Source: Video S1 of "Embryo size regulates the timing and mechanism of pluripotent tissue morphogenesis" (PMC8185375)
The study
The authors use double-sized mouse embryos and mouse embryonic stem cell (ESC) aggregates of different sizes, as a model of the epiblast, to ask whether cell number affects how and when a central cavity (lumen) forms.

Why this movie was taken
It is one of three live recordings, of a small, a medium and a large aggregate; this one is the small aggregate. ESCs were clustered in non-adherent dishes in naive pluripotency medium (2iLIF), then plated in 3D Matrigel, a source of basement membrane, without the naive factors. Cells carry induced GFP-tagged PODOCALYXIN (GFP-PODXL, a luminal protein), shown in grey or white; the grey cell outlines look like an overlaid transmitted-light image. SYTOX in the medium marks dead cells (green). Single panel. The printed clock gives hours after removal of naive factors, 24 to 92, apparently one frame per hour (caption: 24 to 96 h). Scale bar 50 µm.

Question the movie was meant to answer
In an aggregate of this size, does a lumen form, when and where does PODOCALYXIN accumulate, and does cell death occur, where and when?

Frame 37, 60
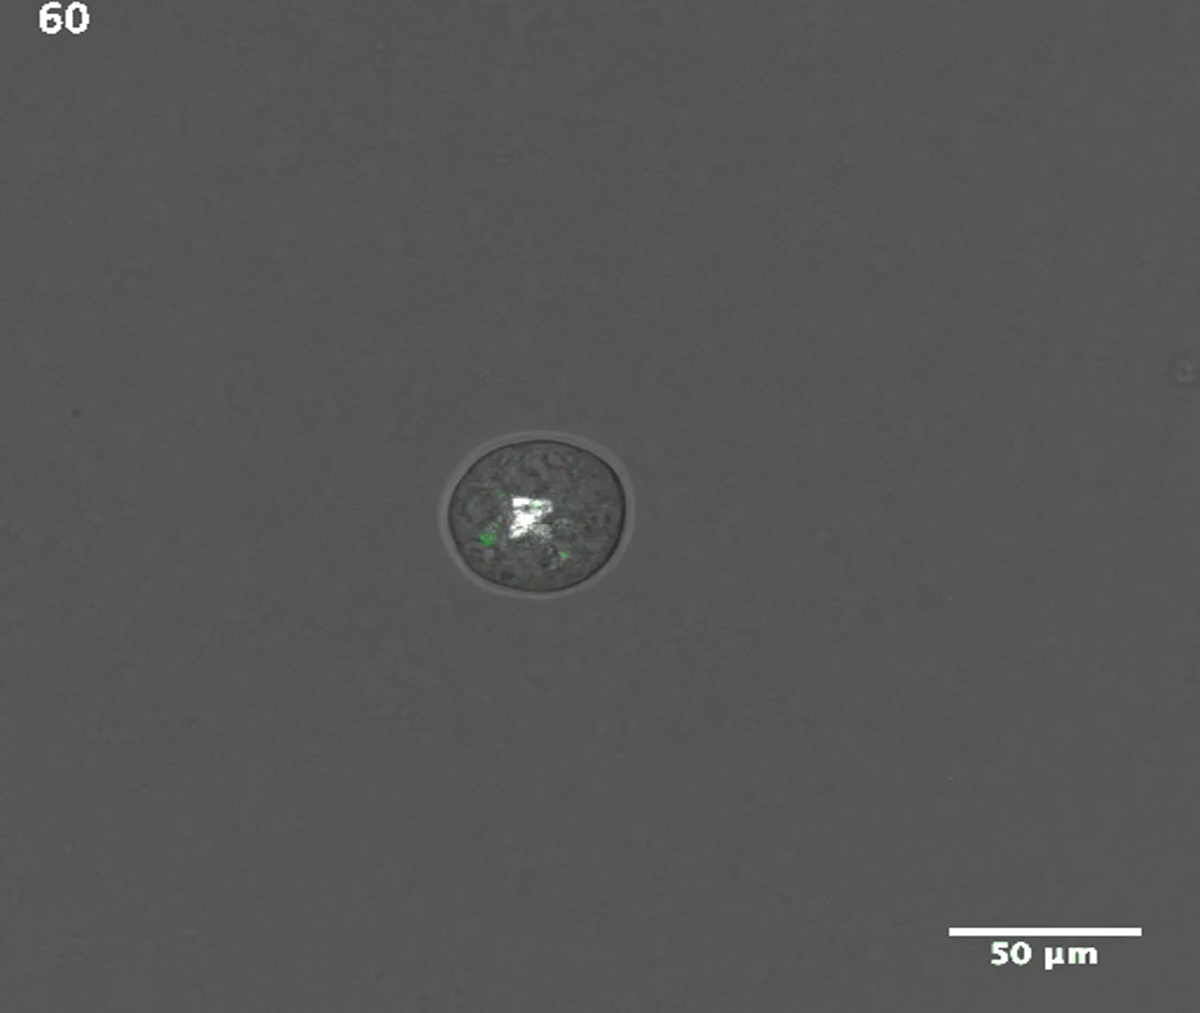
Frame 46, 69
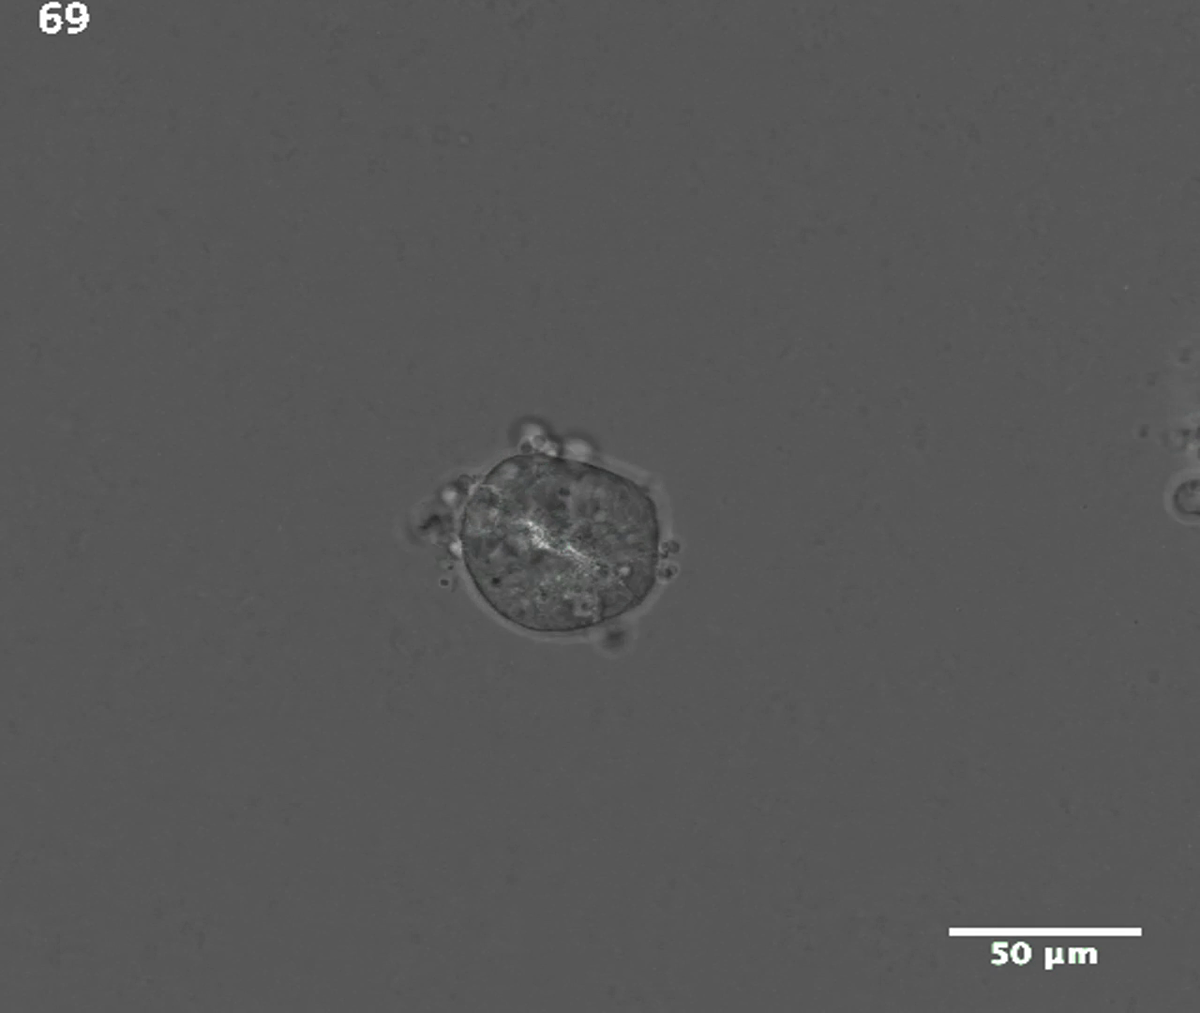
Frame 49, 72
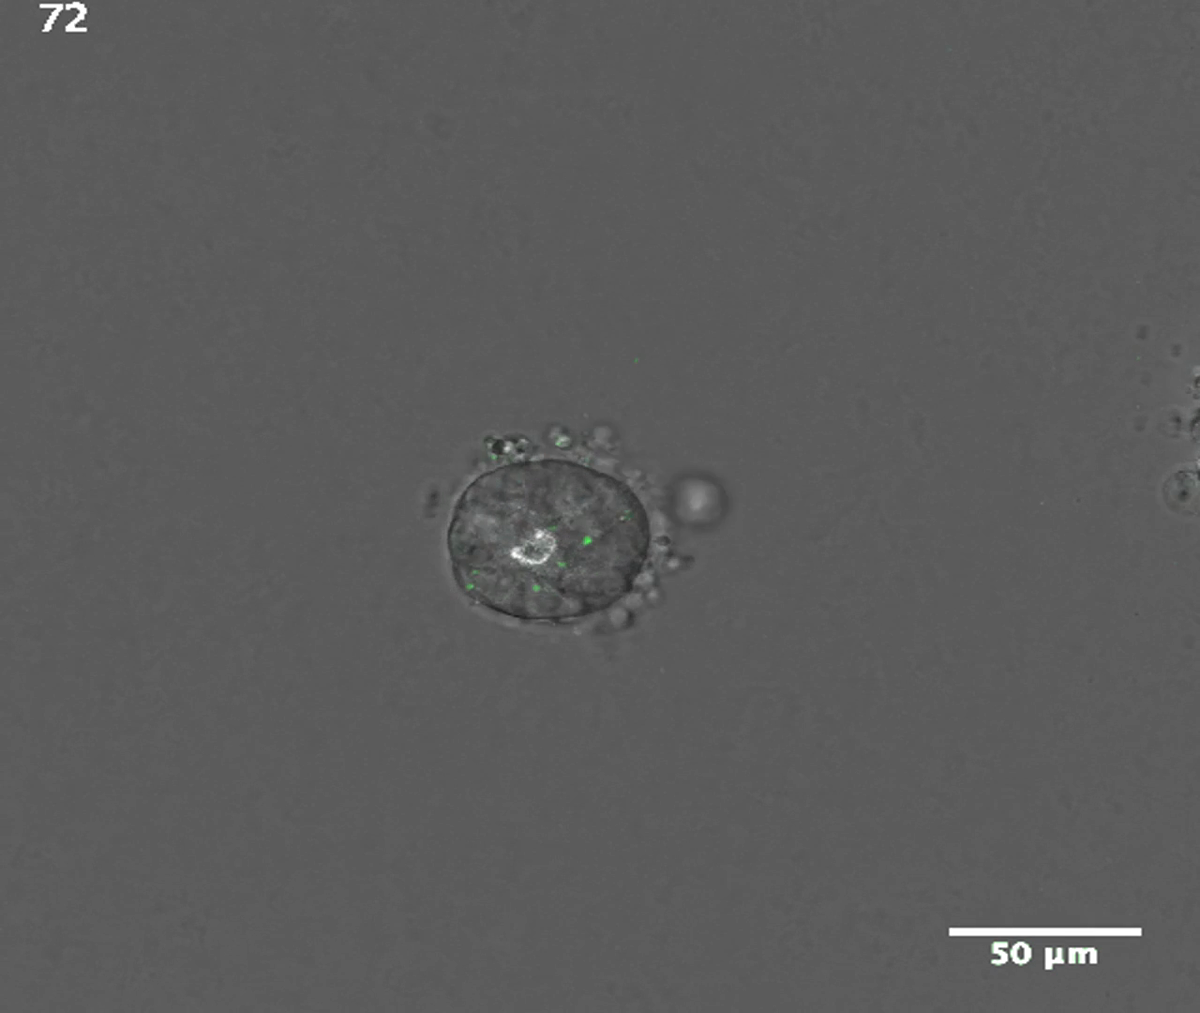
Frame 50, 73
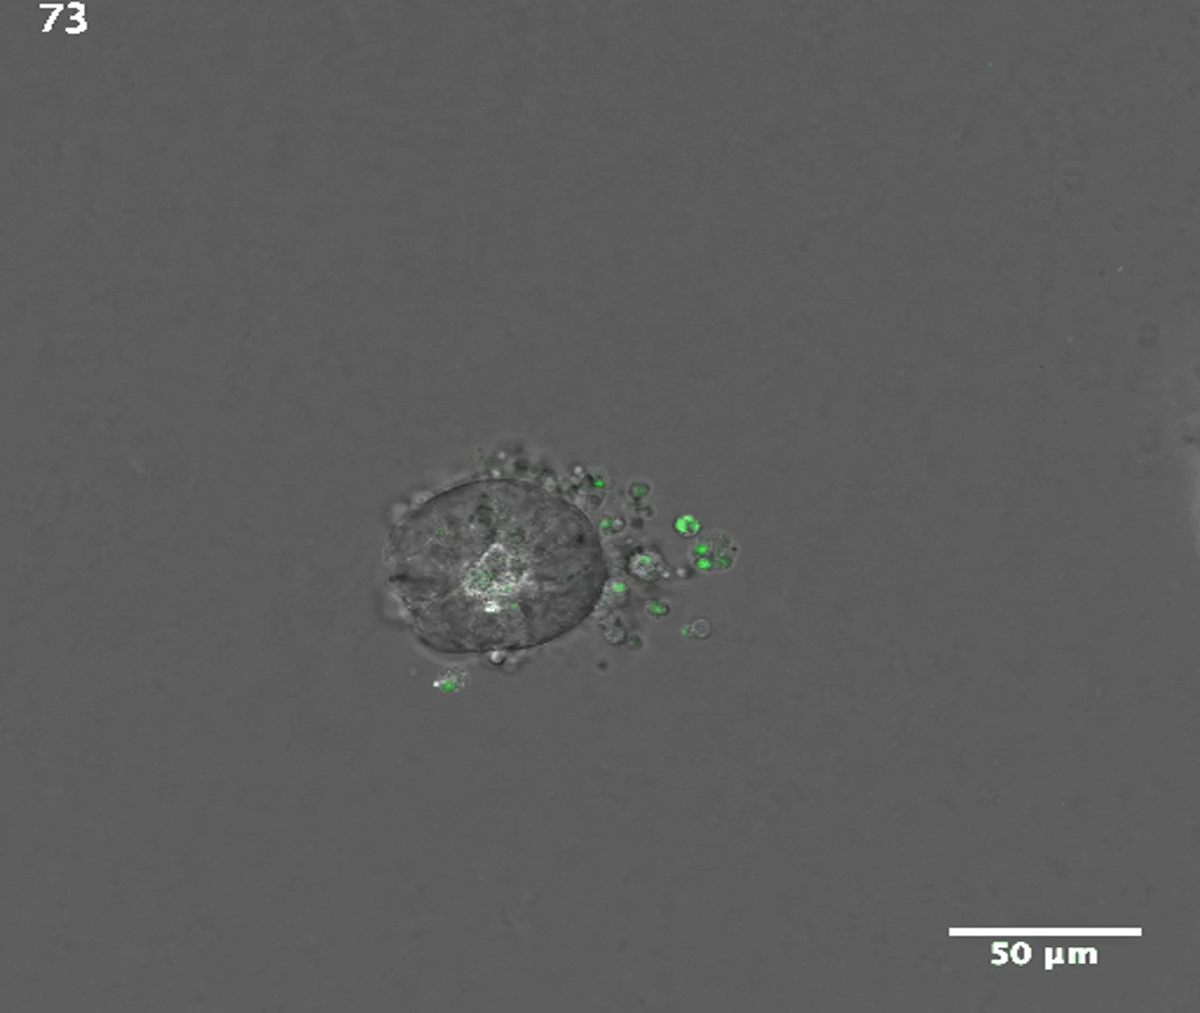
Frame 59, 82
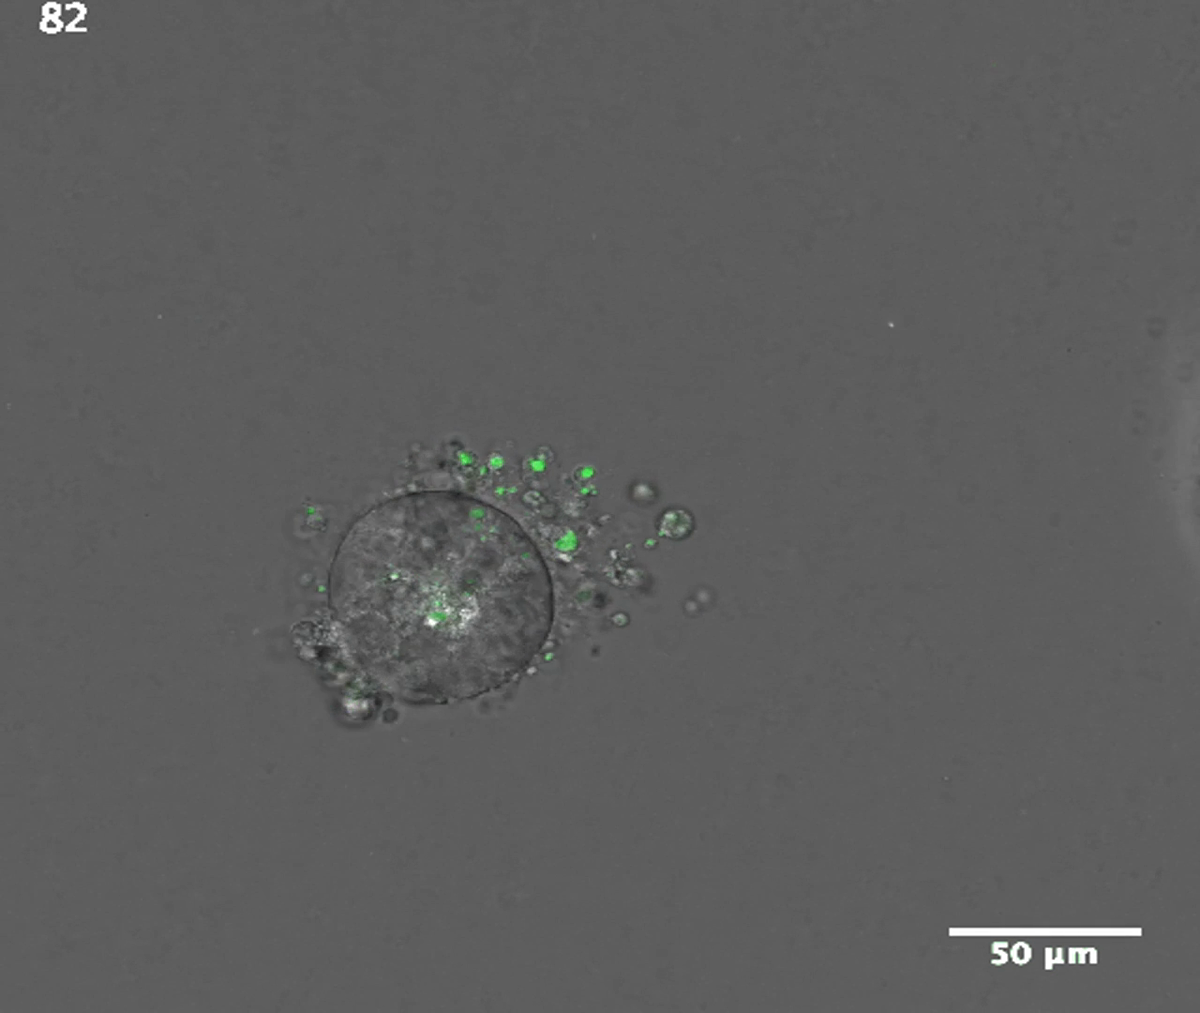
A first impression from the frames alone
Burst of outward blebbing or shedding just before the lumen becomes visible. Seen: the outline is smooth at 64 h, lobed at 65 h and bulging at 66-67 h. Rounded bodies without clear SYTOX lie outside from 68 h, a slit-like PODXL seam appears at 68-70 h and a ring at 72 h. Strong SYTOX is seen outside at 73-74 h. The main tissue stays smooth and intact. Inference: cells or fragments leave basally, possibly alive, and die later in the matrix, so most dead material ends up outside rather than in the cavity. Shedding and the change from patch to seam may share a cause, such as a mitotic wave, higher tension, or removal of cells that exit naive pluripotency poorly. Caveat: the plane and overall brightness change at 72-73 h, so the timing of death outside is uncertain, and some bodies could come from out-of-plane cells that were never integrated.

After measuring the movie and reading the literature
Small stem-cell ball sheds dying material outward
In one of one small mouse stem-cell aggregates filmed, a smooth ball bulged outward for about three hours and was then ringed by bodies that stained as dead later, most likely ordinary outward shedding of dying cells, and no link to cavity opening was shown.

First, what is missing: no lobe was followed into a body, no nuclei or caspase were imaged, and the burst was seen once, in one small aggregate.

Within that limit the event is real. The aggregate is smooth until frame 41 (64 h), carries broad lobes in frames 42-44, and is surrounded by separate bodies from frame 45 while the main tissue stays intact. External bodies are at first SYTOX-negative.

The clock after 72 h is almost certainly wrong. Frames 66-69 fit directly after frame 49: size, position, debris and the neighbour at the edge become continuous. A blind search over block moves picked exactly this move in the small movie and none in the two control movies, though by a modest margin. So external SYTOX begins near 73 h in frame 66, after an apparent acquisition restart, and the published panel labelled 96 h matches frame 69, near 76 h.

Do the bodies leave intact and die later? In the large movie two cells chosen by eye stayed SYTOX-negative for hours and then turned positive in one frame; one had been seen to bulge from the surface, the other was loose from the start. The small movie has no usable case. Because early apoptosis is also SYTOX-negative, this does not show that healthy cells leave.

The published stills favour apoptosis. Bodies lie outside in 6 of 6 wild-type panels at 72-96 h, often CASP3-positive, and are not obvious in 6 of 6 BCL-2 panels. These images were not made for this question, and one set speaks against a simple caspase story: with Z-VAD at 96 h, bodies remain around small and medium aggregates, although inhibition there was incomplete.

The proposed tie to lumen opening is not supported. The paper already counts the compact PODXL patch as a lumen, shedding in the other two movies has different timing, and small BCL-2 aggregates form lumens. Retained naive cells are not favoured, since the REX1 reporter appears off at 72 h. A culture-wide disturbance remains possible because the neighbour sheds too.

The nearest paper opened describes basal delamination in epiblast spheroids leading to differentiation. What remains here is a time course of probable outward apoptotic shedding in one aggregate. Its interest is modest; the misordered frames matter more to anyone reusing this movie.

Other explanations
1. Extrusion of living, non-apoptotic cells that die afterwards: about 20%. For: SYTOX-negative lobes and bodies; Z-VAD bodies remain. Against: SYTOX-negative also fits early apoptosis; outside bodies in Fig. 3 are often CASP3-positive and not obvious with BCL-2.

2. Debris or loose cells from outside the aggregate, including the neighbour: about 10%. For: neighbour carries bodies and SYTOX in frames 40-49; the large sphere appears at frame 49 without being seen to leave. Against: lobes are continuous with the aggregate and bodies lie on all sides.

3. Focal-plane change producing apparent lobes: about 5%. For: halo and PODXL change at frames 41-42. Against: lobes change position across 3 of 3 frames and earlier frames are smooth.

Possible triggers, not exclusive of the above and untested: a culture-wide disturbance (the neighbour sheds in the same hours; but 0 of 2 other movies show a burst at 64-68 h); a mitotic wave or tension change (no data). Poor exit from naive pluripotency: not favoured, REX1 reporter appears off in small, medium and large -2iLIF aggregates at 72 and 96 h (Fig. S2A,B), but rare cells were not examined.

Gain change as sole source of external SYTOX: unlikely.

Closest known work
Nearest opened: PMC7616279 (passages). Mouse epiblast-like spheroids in Matrigel; crowding causes basal delamination with loss of lumen contact and Brachyury expression. Same: basal exit from an epiblast epithelium. Differs: later state; the passages describe differentiation, not shedding and death.

PMC8185375 (source, opened): same movies; bodies visible, undescribed.

PMC3991392 (passages): ESCs in Matrigel form rosettes and a lumen by 36-48 h, apoptosis not required; the passages do not report outward shedding.

PMC4409078: seen only as an abstract.

Left as new: only the time course in one small aggregate, smooth to lobed to shedding in about 3 h, with SYTOX lagging. Searches covered titles and abstracts and cannot show absence from print.

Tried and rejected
Sphere in the small movie as a live-to-dead event: rejected, plane changes. Burst linked to lumen opening: not supported; medium has bodies outside from about 51 h while several cavities form, large sheds from about 41-46 h before a single cavity, and BCL-2 small aggregates form lumens. Outline solidity as a burst detector in the other movies: not informative, their outlines are irregular and debris is included (medium 0.92-0.97, large 0.83-0.96, no recovery of a smooth-then-lobed step). Gain step as sole cause of external SYTOX. Printed order after 72 h. A check gave no output and was rerun; scale-bar measurement in a check failed.

